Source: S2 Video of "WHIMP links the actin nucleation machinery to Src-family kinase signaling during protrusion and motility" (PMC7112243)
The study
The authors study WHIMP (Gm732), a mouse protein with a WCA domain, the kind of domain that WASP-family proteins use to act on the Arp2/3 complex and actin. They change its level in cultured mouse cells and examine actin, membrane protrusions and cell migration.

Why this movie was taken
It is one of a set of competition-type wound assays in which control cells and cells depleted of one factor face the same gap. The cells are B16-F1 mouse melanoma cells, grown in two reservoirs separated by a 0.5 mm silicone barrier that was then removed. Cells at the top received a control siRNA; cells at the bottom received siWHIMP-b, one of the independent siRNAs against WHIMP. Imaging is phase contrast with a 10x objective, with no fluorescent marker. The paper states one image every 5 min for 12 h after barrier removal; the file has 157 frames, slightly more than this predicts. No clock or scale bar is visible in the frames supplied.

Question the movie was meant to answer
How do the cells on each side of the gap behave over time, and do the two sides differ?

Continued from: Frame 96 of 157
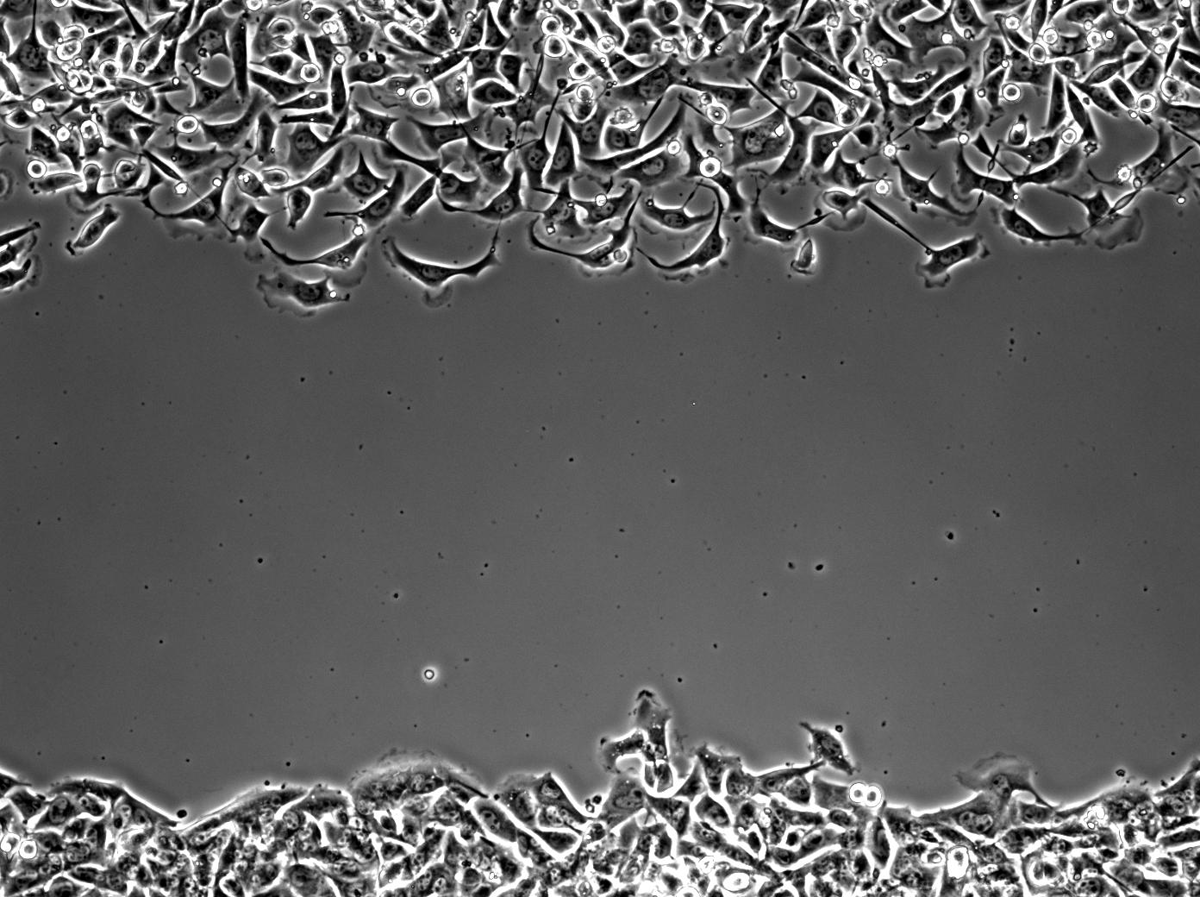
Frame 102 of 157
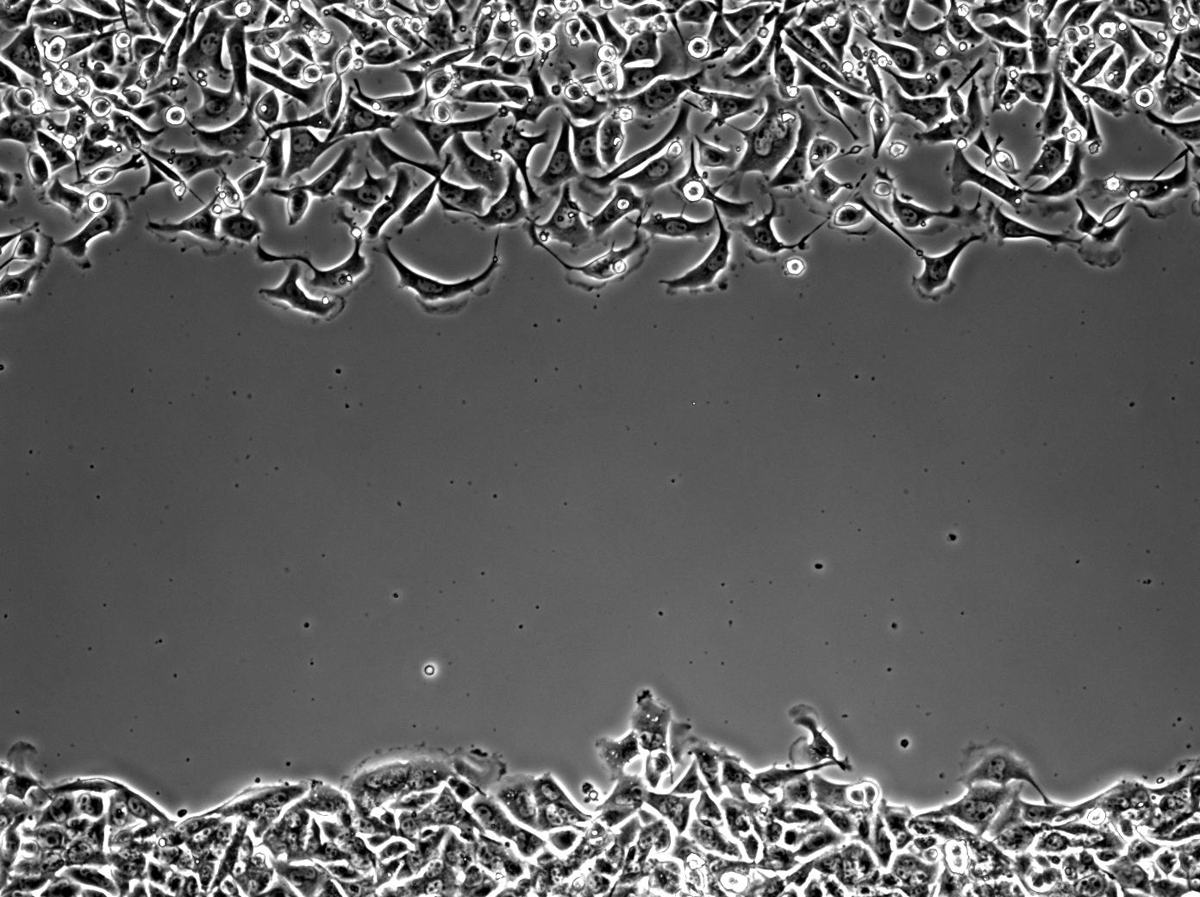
The foremost control cell pauses and reshapes. Its broad lamella at the former tail end shrinks within about 10 minutes, a thin band then reopens along the gap-facing edge and at both ends, and the tail-end lobe is withdrawn in the last 5 minutes, leaving a compact body with a newly concave rear and its remaining lamella at the opposite end. Its front gains only about 5 µm while the follower closes up until the two appear to touch. Contact may locally inhibit protrusion, but the first shrinkage starts before clear contact, so ordinary lamellipodial turnover is equally plausible. The broad crescent beside it instead replaces a small central lobe with a wide lamellipodium and carries its nucleus forward roughly 10 µm. The slender cell that had just snapped from its rear tether rounds up within about 5 minutes and stays round, whether entering mitosis or losing adhesion.

The siWHIMP-b cells still open new lamellae, at a previously quiet stretch and beside an old bulge, but gain little ground. The spiky cell abruptly bends and fans out toward the gap, while the central projection widens without lengthening. The mitotic daughters begin to lose their bright, rounded look, probably re-spreading. Protrusion starts readily; sustained travel remains rare.

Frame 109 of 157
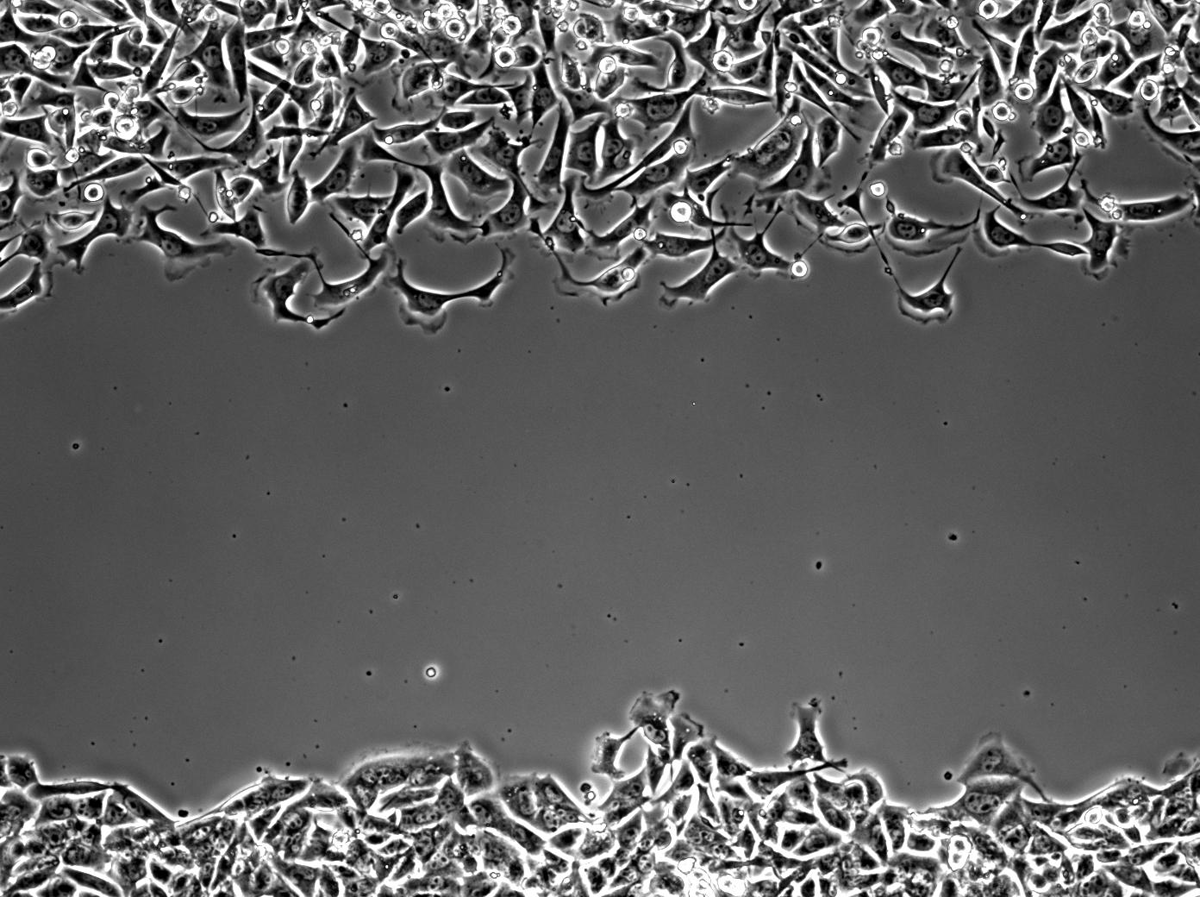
The foremost control cell loses its forward polarity again and curls sideways. A fresh lamella spreads at the end away from its follower within about 25 minutes, while the gap-facing edge thins into a narrow tail reaching beneath the follower. This fits repulsion at contact, though spontaneous repolarization is equally possible. Other control cells keep the front moving: one at the far side of the front opens a crescent and advances about 20 µm on stretched rear strands, another unfolds a broad lamella into the gap, and the broad crescent shifts its lamellipodium and body toward one end. The cell that rounded up has not divided, so adhesion loss looks increasingly plausible.

The siWHIMP-b projection loosens as a side cell arches away and opens a hole, yet its tip barely advances. The formerly spiky cell straightens and splits its front while its base stays anchored. One flank cell gains about 10 µm; lamellae elsewhere withdraw. Local loosening without travel weakens cohesion as the sole brake and fits poorly sustained protrusion, although rear anchorage may contribute.

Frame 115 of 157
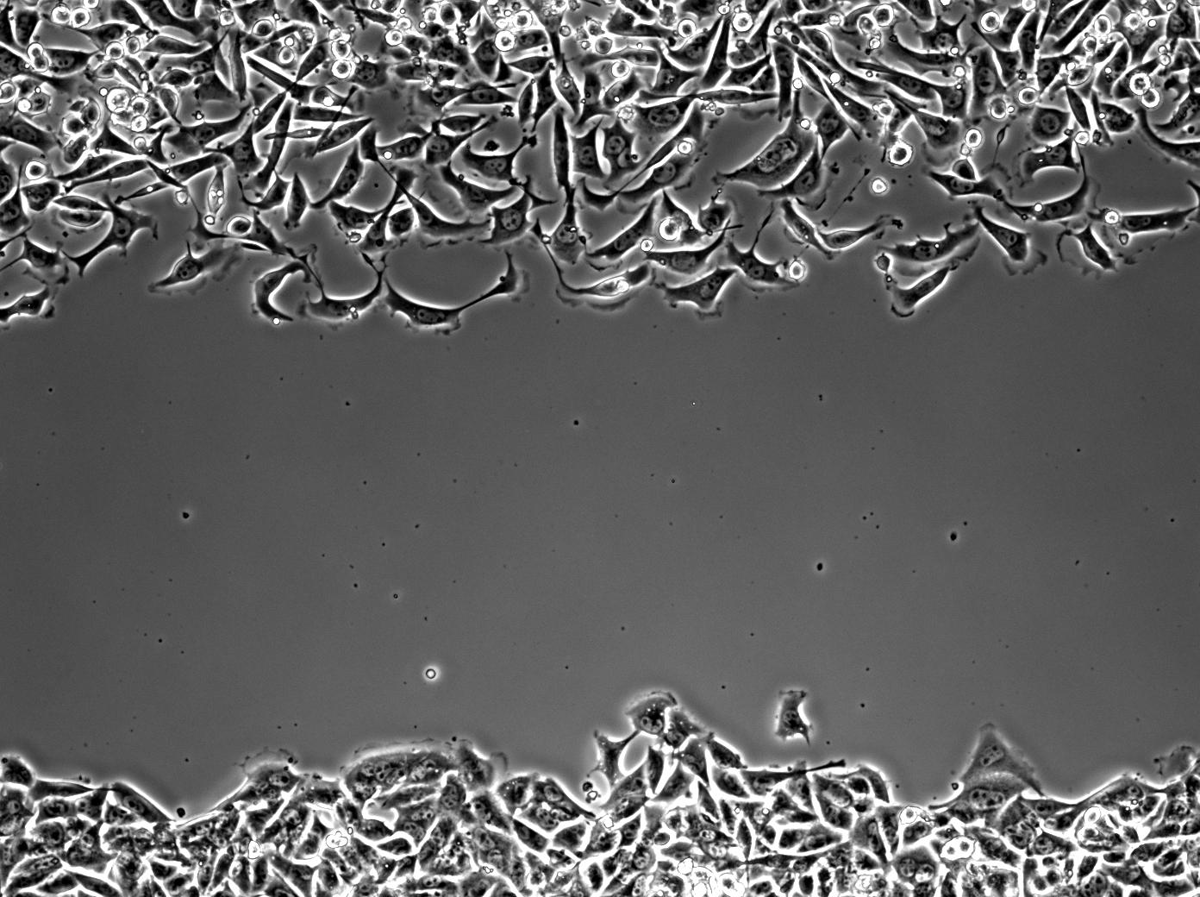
Rear release dominates both fronts over these 30 minutes, and on neither side does it bring forward gain. On the depleted side, the formerly spiky siWHIMP-b cell fans out, pulls its base off the sheet within about 15–20 minutes, and then shortens into an isolated, compact cell. Its rear moves up roughly 20 µm while its tip stays nearly in place and the fan shrinks, so contraction, probably by myosin, outdoes protrusion. Free of neighbours, this cell now offers a cleaner test of whether cohesion was holding it back, though it has had little time to show. The central projection's split tip merges into one fan without advancing, and the flank cell gains 5–10 µm as a pointed triangle.

Control cells also let go, and here release even costs ground. The cell on stretched rear strands draws in one arm and its other strand fails at the far end and recoils, yet the body ends up 10–15 µm back toward the crescent behind it, with which its remaining arm is in contact, and its lamella shrinks to one corner. Pull from that side now exceeds protrusion. The foremost cell withdraws its tail from beneath its follower and curls into a tight crescent facing along the front, while the follower draws level. That fits contact repulsion, but does not prove it.

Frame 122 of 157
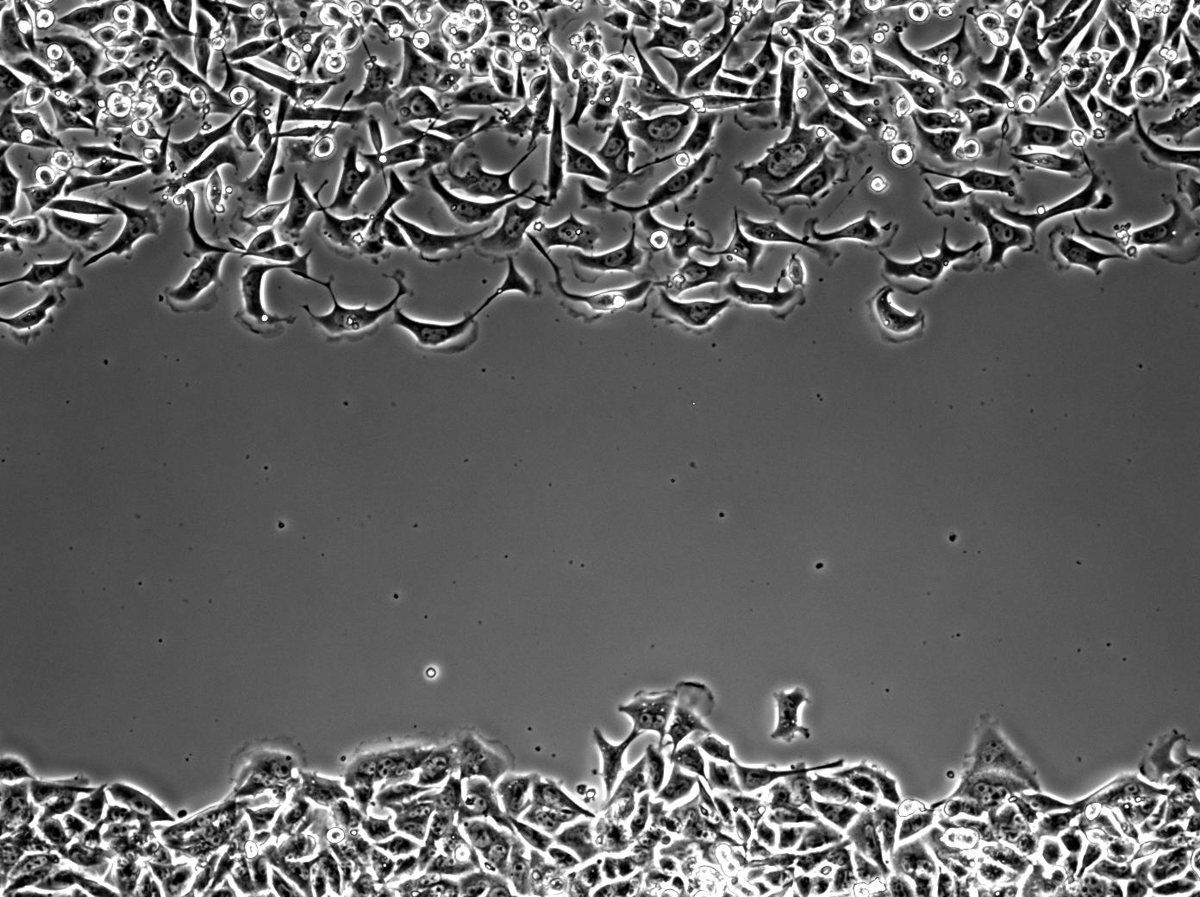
A control cell turns stored tension into forward travel in a clear sequence. The cell that had been drawn back against its neighbour first reshapes, then over about 15 minutes spreads a rounded lamella gapward while its rear stretches thin. The tail gives way within one 5-minute interval, the cell snaps into a crescent, and by the end its front lies roughly 15 µm and its body nearly 20 µm farther out. Branched-actin protrusion probably built tension against rear adhesions or contacts that then failed, leaving lamella around the gap-facing side. Next to the follower of the tightly curled leader, a broad crescent retracts one side arm and advances about 15 µm, still tethered at its other end. The curled leader itself partly straightens and reopens lamella toward the gap.

The isolated siWHIMP-b cell becomes waisted, with both ends splayed, and barely moves. With no neighbours touching it, this strengthens the case for poor polarity or persistence over cohesion, though it is only one cell over about 45 minutes. At the central projection, the cell beside the tip abruptly opens a broad fan, and lamellae widen on older bulges, but advances are mostly 10 µm or less.

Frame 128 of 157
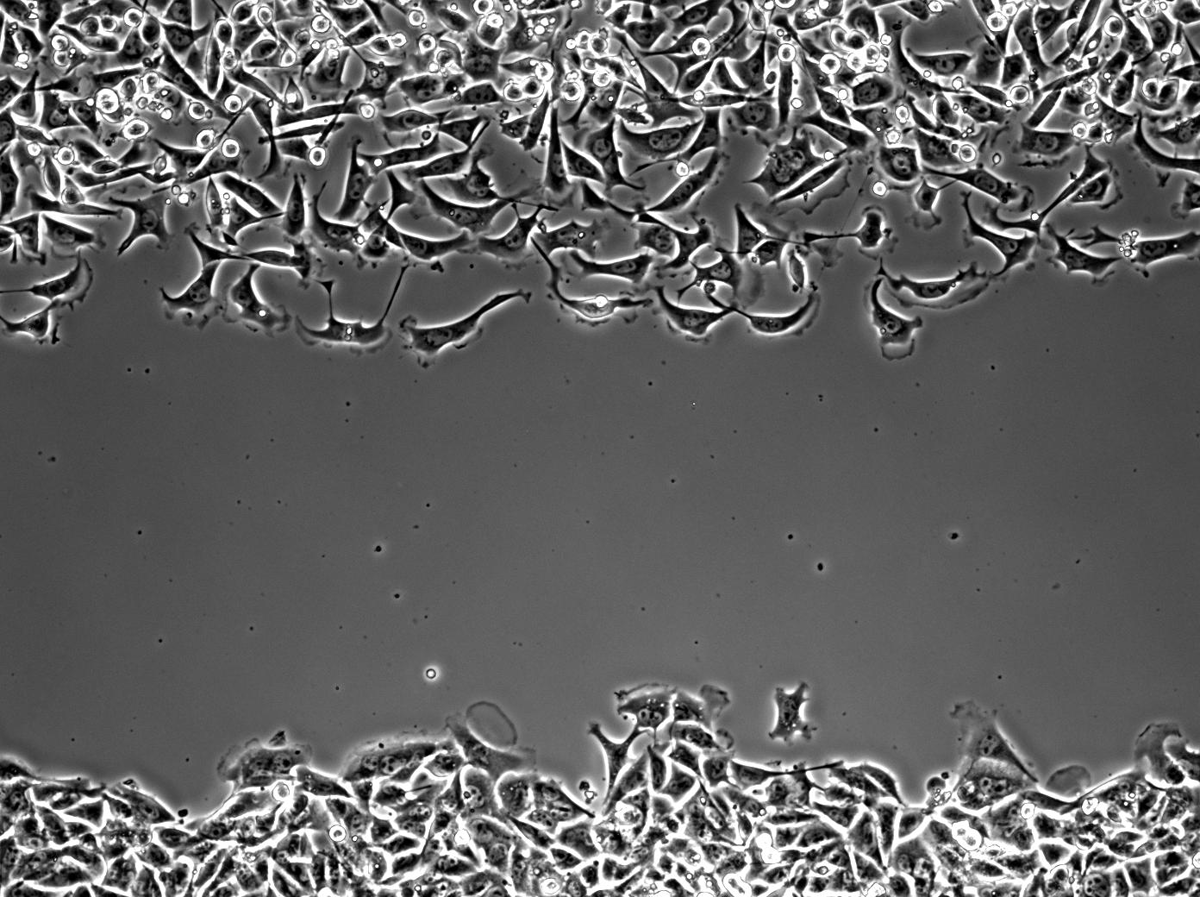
Control cells put protrusion back at the gap-facing end, while the siWHIMP-b cells again build lamellae that do not carry them forward. The control cell that had just snapped into a crescent opens out over these 30 minutes and becomes the foremost: its body swings to point into the gap, a rounded lamella grows at the leading end, and its front gains 10–15 µm while its rear stretches back beside a neighbour. Rear release has thus been followed here by renewed outward polarity. The earlier, tightly curled leader only thickens and spreads lamella without gaining ground. The two-armed crescent next to it advances about 10 µm as both arms draw into thin, straight strands, presumably under tension from adhesions that have yet to yield. Another crescent loses its splayed rear foot and gathers lamella at the opposite end.

At the siWHIMP-b projection, the broad fan collapses within about 10 minutes and only partly reopens, leaving the tip in place. Another margin cell balloons out a thin, oval protrusion, perhaps a weakly attached lamella or a large bleb. The isolated cell remains nearly stationary more than an hour after detaching, with small spikes around it, further weakening cohesion as the main brake, though poor adhesion turnover is possible.

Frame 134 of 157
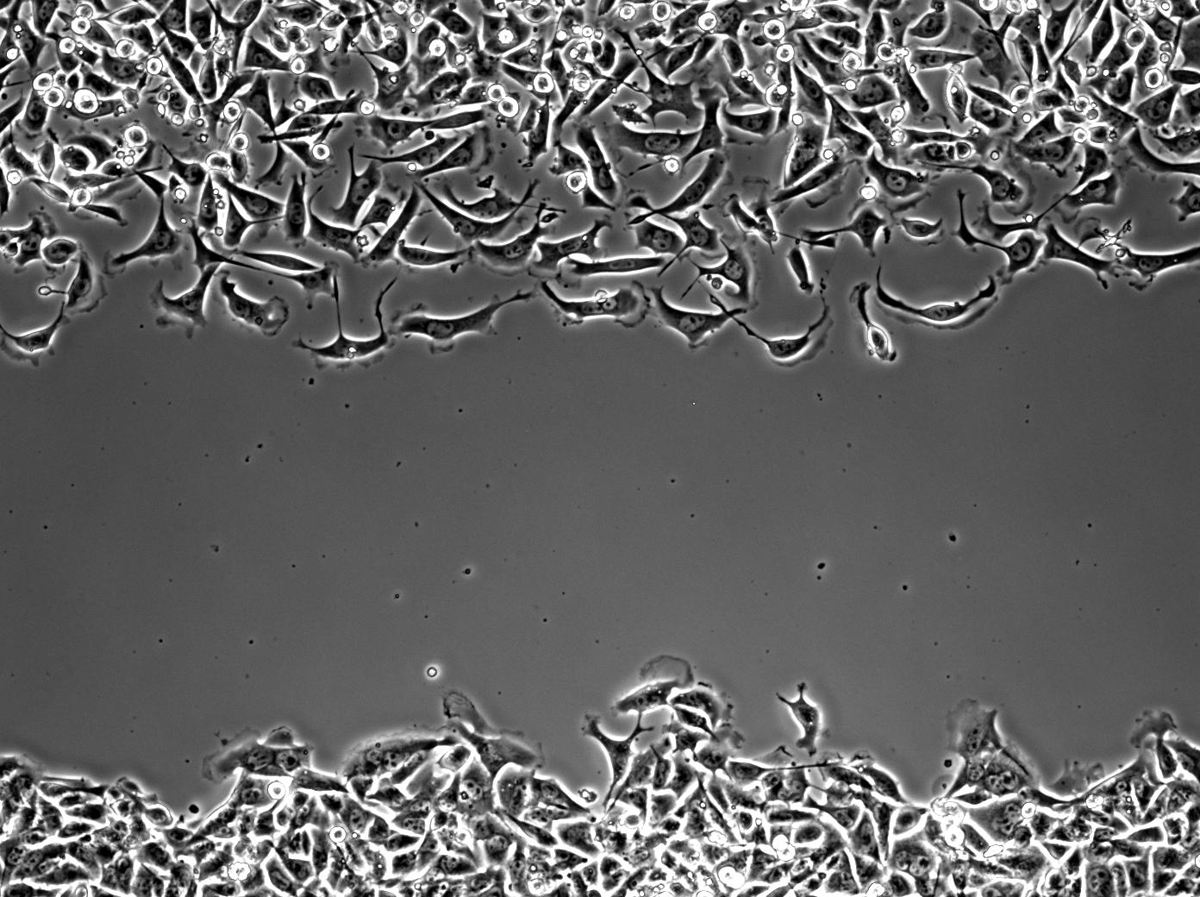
The control front keeps advancing even as its newest leader stalls. That cell loses its rebuilt lamella within about 10 minutes and, within a single 5-minute step, contracts into a narrow, phase-bright body on a thin strand, with little net gain, so its outward polarity did not last. Meanwhile two neighbouring crescents bow gapward by roughly 15–20 µm, and one draws level with it. At the far end of the front, a control cell's straight rear strand gives way within 5–10 minutes and recoils to a short, beaded stub, as expected for a tail under tension; its lamella faces along the front.

Control cells thus also make short-lived protrusions, so what differs is perhaps how often protrusion and rear release combine into travel. The siWHIMP-b balloon protrusion collapses to a finger late on, while the central projection opens a thin, rounded lamella 15–20 µm outward, with its cell bodies lagging. The isolated siWHIMP-b cell elongates back toward the sheet and all but touches it, so even when free it did not maintain outward polarity.

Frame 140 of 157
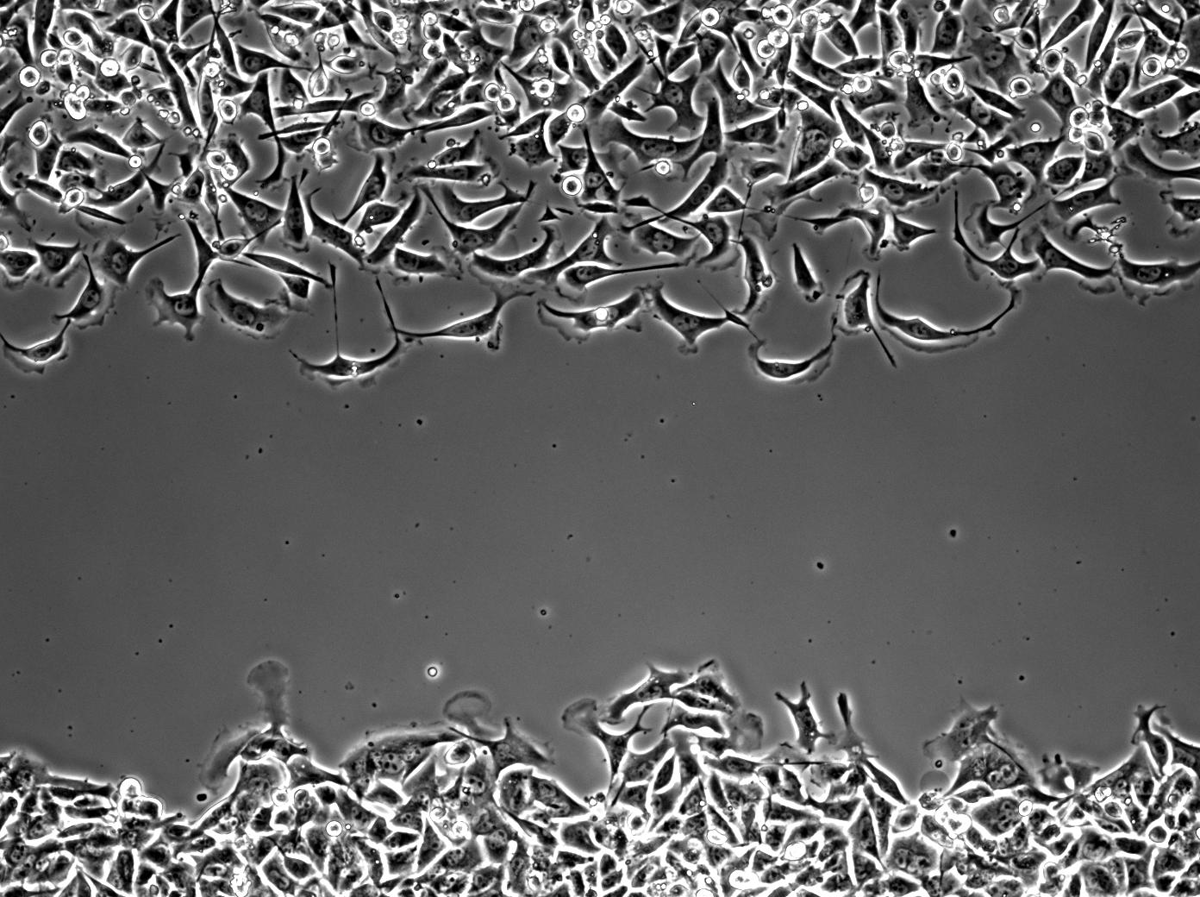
The control leader that had stalled now reverses, while neighbouring crescents carry the front on. Its body slides back toward the margin by roughly 25 µm, mostly within the first 10–15 minutes, leaving a long, straight strand pointing into the gap. That former front end probably remains adhered and has become the tail. Meanwhile the broad crescent beside it gains about 20 µm, and the two-armed crescent about 10 µm with both rear strands still unbroken, so it travels by stretching them.

The siWHIMP-b cells extend far without their bodies following yet. On one flank bulge, a pale, very thin lamella grows about 40–50 µm in 20 minutes on a narrowing neck, while the cell bodies stay put. Elsewhere the central projection's rounded lamella collapses within about 10 minutes into spiky tips, the earlier finger reopens into an oval lamella, and new lamellae open on the projection's flanks. Counting these lamellae, the depleted margin gains about 8 µm on average, as much as the control front, so its lag is no longer widening here. Protrusion thus occurs vigorously; coupling to adhesion and body movement seems the weaker step, though this cannot be assigned to WHIMP alone.

